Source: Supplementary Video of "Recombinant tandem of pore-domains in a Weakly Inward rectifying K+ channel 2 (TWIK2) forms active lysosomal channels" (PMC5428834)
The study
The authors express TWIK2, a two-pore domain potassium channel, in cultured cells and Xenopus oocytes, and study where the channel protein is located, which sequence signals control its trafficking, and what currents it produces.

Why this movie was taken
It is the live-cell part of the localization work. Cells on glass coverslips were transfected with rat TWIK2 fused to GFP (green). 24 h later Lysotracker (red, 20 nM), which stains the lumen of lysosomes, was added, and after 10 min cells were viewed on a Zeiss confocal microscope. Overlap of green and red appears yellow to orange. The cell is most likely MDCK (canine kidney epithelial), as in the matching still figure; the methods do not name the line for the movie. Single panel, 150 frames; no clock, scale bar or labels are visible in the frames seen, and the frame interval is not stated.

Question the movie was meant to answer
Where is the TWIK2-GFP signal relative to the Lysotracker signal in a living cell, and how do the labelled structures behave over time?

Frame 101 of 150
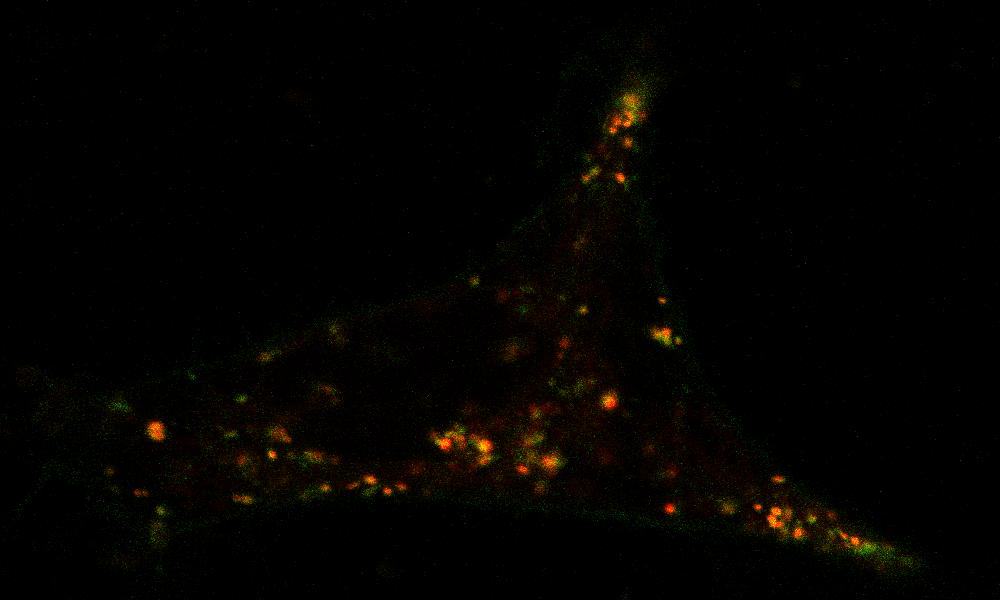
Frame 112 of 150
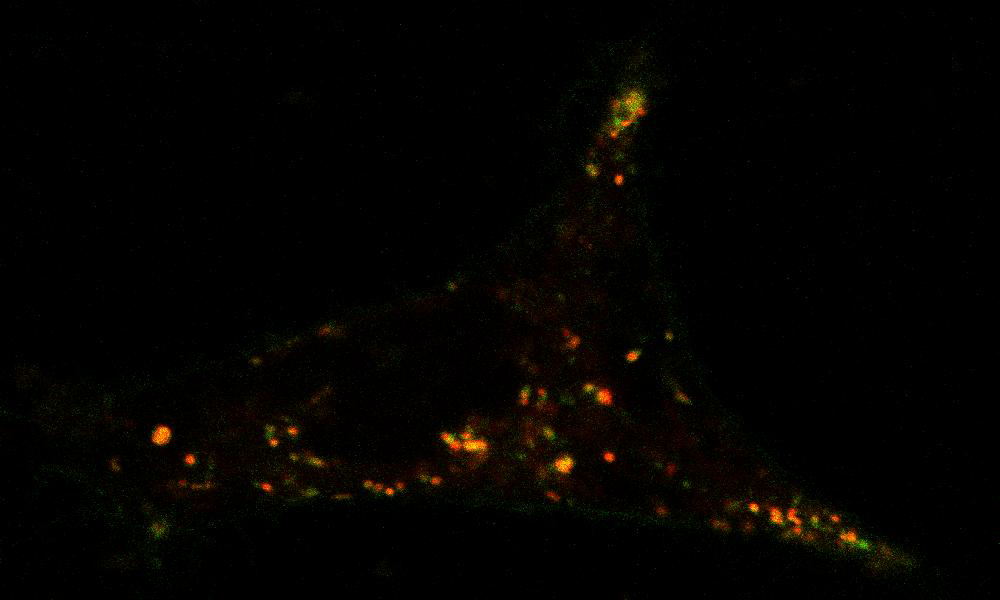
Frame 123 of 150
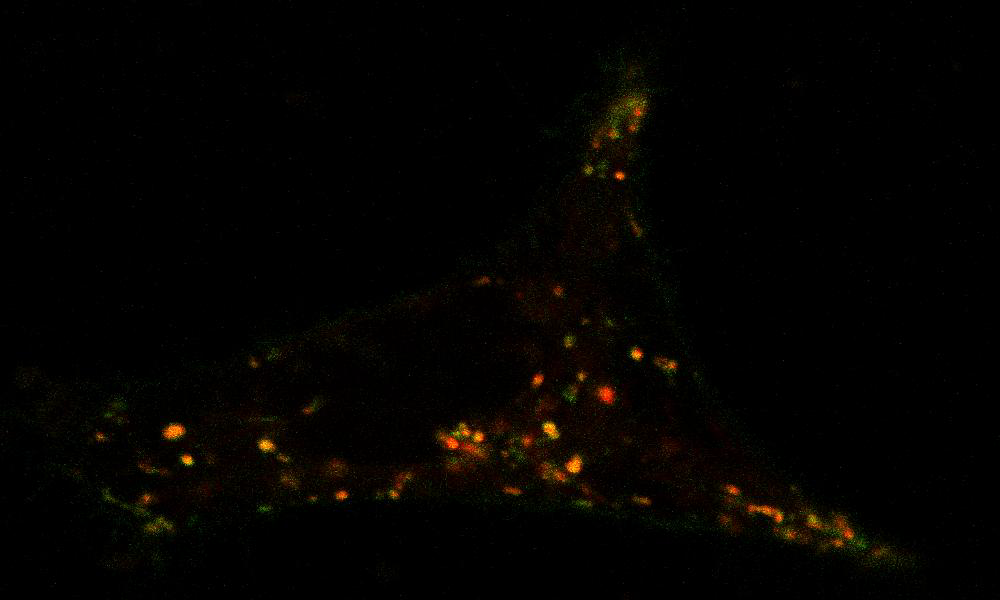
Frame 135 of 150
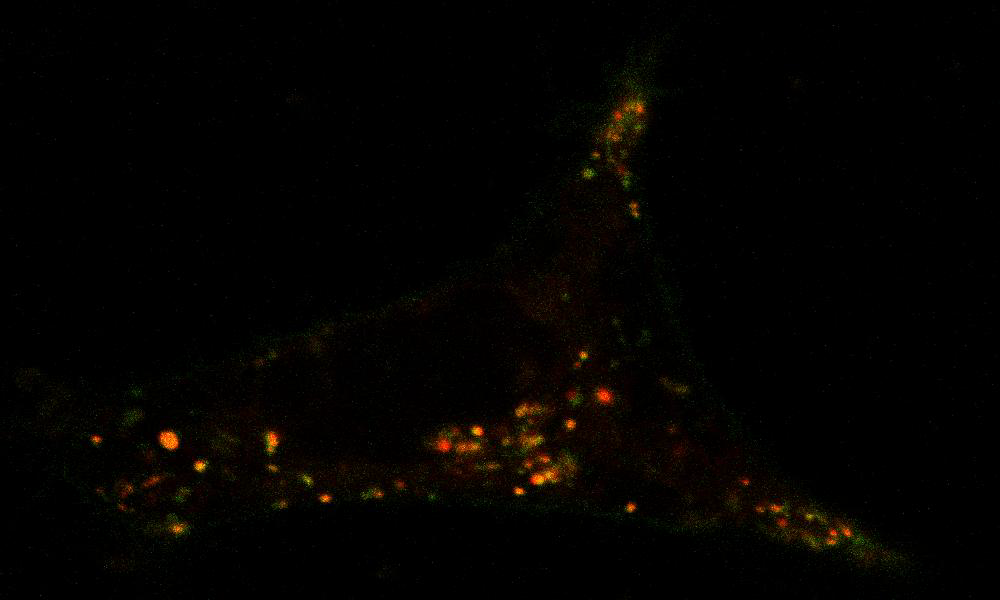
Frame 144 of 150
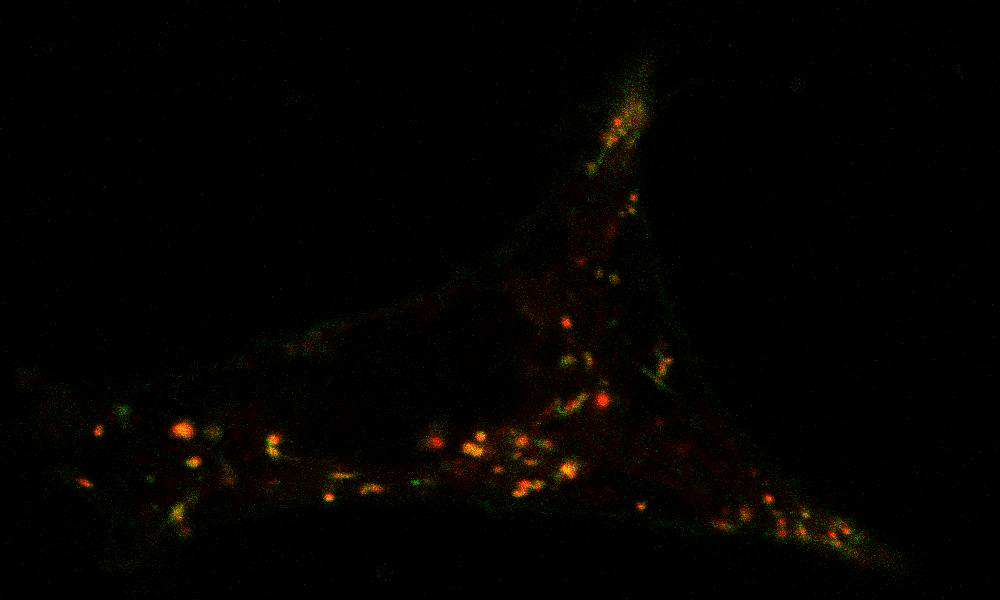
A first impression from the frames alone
A parked acidic organelle progressively loses TWIK2-GFP relative to Lysotracker while TWIK2-rich bodies and a strand appear against it. Seen: the vesicle carries both labels clearly when it arrives (frames 94-101). It then stays almost in place and becomes strongly Lysotracker-dominated (frames 111-145). Small TWIK2-rich bodies lie against it at frames 103-123, a TWIK2-containing strand extends from it at 144-145, and a small TWIK2-rich body touches it at 150. Nearby juxtanuclear vesicles stay double-labelled, so cell-wide GFP bleaching is a poor explanation. Known: endolysosomes can export membrane cargo through tubules, and K2P channel termini face the cytosol, so a terminal GFP on limiting membrane should not be quenched by lumenal acid. Inference: the organelle may be sorting TWIK2 out, internalizing it into lumenal vesicles where GFP is quenched or degraded, or acidifying further. The notes treat the adjacent bodies as neighbours and do not follow the ratio. Defocus of a membrane shell relative to its lumen is the main alternative.

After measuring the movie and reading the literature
One lysosome dims in TWIK2, but not steadily
In one acidic organelle in one cell the green TWIK2 signal really falls by about half while the red acid dye stays level, but it falls in a quick step with partial recoveries, the missing green does not turn up in the body beside it, and most other organelles do not fall, so export of the channel is not shown.

One acidic organelle in one TWIK2-GFP cell arrives double-labelled and later looks almost purely red. The first reader proposed progressive loss of the channel through bodies and a strand at its surface. The loss of green is real; its steadiness, the strand and the transfer are not supported. What caused it is untested: there is no z-stack, acid-stable tag or second movie.

Green falls 58% between frames 96-100 and 126-128 while red falls 9%. The fall holds in the unclipped rim and for apertures of 5-15 pixels. Cell-wide bleaching is about 5%, and the global ratio does not drop at the step.

The course is not progressive. The ratio steps from 0.54 to 0.35 in frames 99-103, sinks to 0.23 at 126-128, then rises and falls twice and ends at 0.375. Among 13 bright late tracks, two fall by a quarter or more, four stay flat and seven rise. Its quick drop ties for the largest of 45 tracks, so it is an extreme, not a general behaviour.

The neighbours do not explain it as export. The body beside it at 102-113 carries both dyes and sits where green haze already lay. A first count that moved with the vesicle suggested a match; a fixed region gained red at the step but no green. The strand at 143-145 belongs to a nearby cluster.

My best guess, at about 0.40, is small TWIK2-bearing bodies overlapping a redder endolysosome and leaving, partly out of plane. The ratio correlates with green-red offset (r=0.43), but the first high ratio and one later rise have little offset, and other organelles show equal offsets. Nearly as likely (0.35) is motion in depth with a colour offset, or a turning patchy membrane: the movie's one focus step, at 79-83, changes ratios. Simple defocus of a shell has the wrong sign. Lumenal quenching (0.10) fits loss in place but not the recoveries; export by fission is about 0.06.

The paper says only that the lysosomes move; Fig. 2C shows wide ratio differences between neighbours. Its supplement names the cells as HEK293. Endolysosome kissing and budding, and internalization of lysosomal membrane proteins, are published. What remains new is one unexplained time course.

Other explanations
(a) Axial motion with an inter-channel depth offset, or turning of a patchy membrane: about 0.35. For: green lost in place with no sideways gain; the one focus change in the movie, f79-83, moves the global ratio from 0.49 to 0.61 and single tracks both ways; a modelled 0.2-0.3 um channel offset with 0.5-0.6 um motion symmetric about red focus gives about twofold ratio change with little net red change. Against: needs that particular path; red amplitude and width are flat (sigma 3.9-4.0 px); the offset is unknown. Defocus of a uniform shell round a lumen is excluded as modelled: it raises green/red and lowers red. Whole-field focus shift at f99-103 excluded.
(b) Internalization and quenching or degradation in the lumen: about 0.10. Fits green loss in place at constant red and the slow f113-128 decline. Against: recoveries; the half-lives shown for tagged lysosomal membrane proteins in PMC8337054 are hours in transient HEK293 expression, though our frame interval is unknown and quenching can precede degradation.
(c) Export by fission of a TWIK2-rich carrier: about 0.06. A first wedge count that moved with the vesicle seemed to match, but the fixed-region test came out against it; the neighbour also holds red; the strand is not the vesicle's.
(d) Further acidification: about 0.02; red does not rise, although clipping limits this.
(e) Bleaching alone: about 0.02; only about 5% cell-wide.
Other: about 0.05.

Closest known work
Nearest opened: PMC5026700 (passages): live NRK cells; late endosomes and lysosomes kiss and fuse, endolysosomes bud tubules that retract or break off, and lysosomes lie close to endolysosomes. Same: acidic organelle with touching partners. Differs: lumenal dextran and enzyme substrate, not a membrane channel.
PMC8337054 (opened, passages): ubiquitin/ESCRT internalization of human lysosomal membrane proteins, GFP-tagged, HEK293. Same: loss of a membrane protein from lysosomes. Differs: population blots and stills, other proteins.
PMC10202452 (opened, passages): TWIK2-GFP in macrophage endosomes moves to the plasma membrane with Rab11a after ATP. Same channel; no single-lysosome ratio.
PMC12459091 (abstract only): LRRK2-driven lysosomal tubulation and sorting. PMC8967991 (abstract only): ESCRT-I and MCOLN1 degradation.
Left as new: only a green/red time course for one TWIK2 organelle, cause unknown.

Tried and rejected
Sideways transfer to the adjacent body at f99-103: apparent in a moving wedge (green +6000, red +7000), not found in a fixed region excluding the vesicle. Red clipping: rejected by rim ratio. Aperture choice: fall holds at 5-15 px. Bleaching: about 5%. Whole-field focus shift at f99-103: none. Uniform shell defocus: wrong sign in simulation. Repeated or spliced frames: none found by frame differences; one focus jump at f79-83, before the event. Strand from the vesicle: traced to the neighbouring cluster. Green-red offset as proof of a composite: only moderate correlation and not special to this vesicle. Positive control: the same measurement picks up the focus step and ratio rises in other tracks.

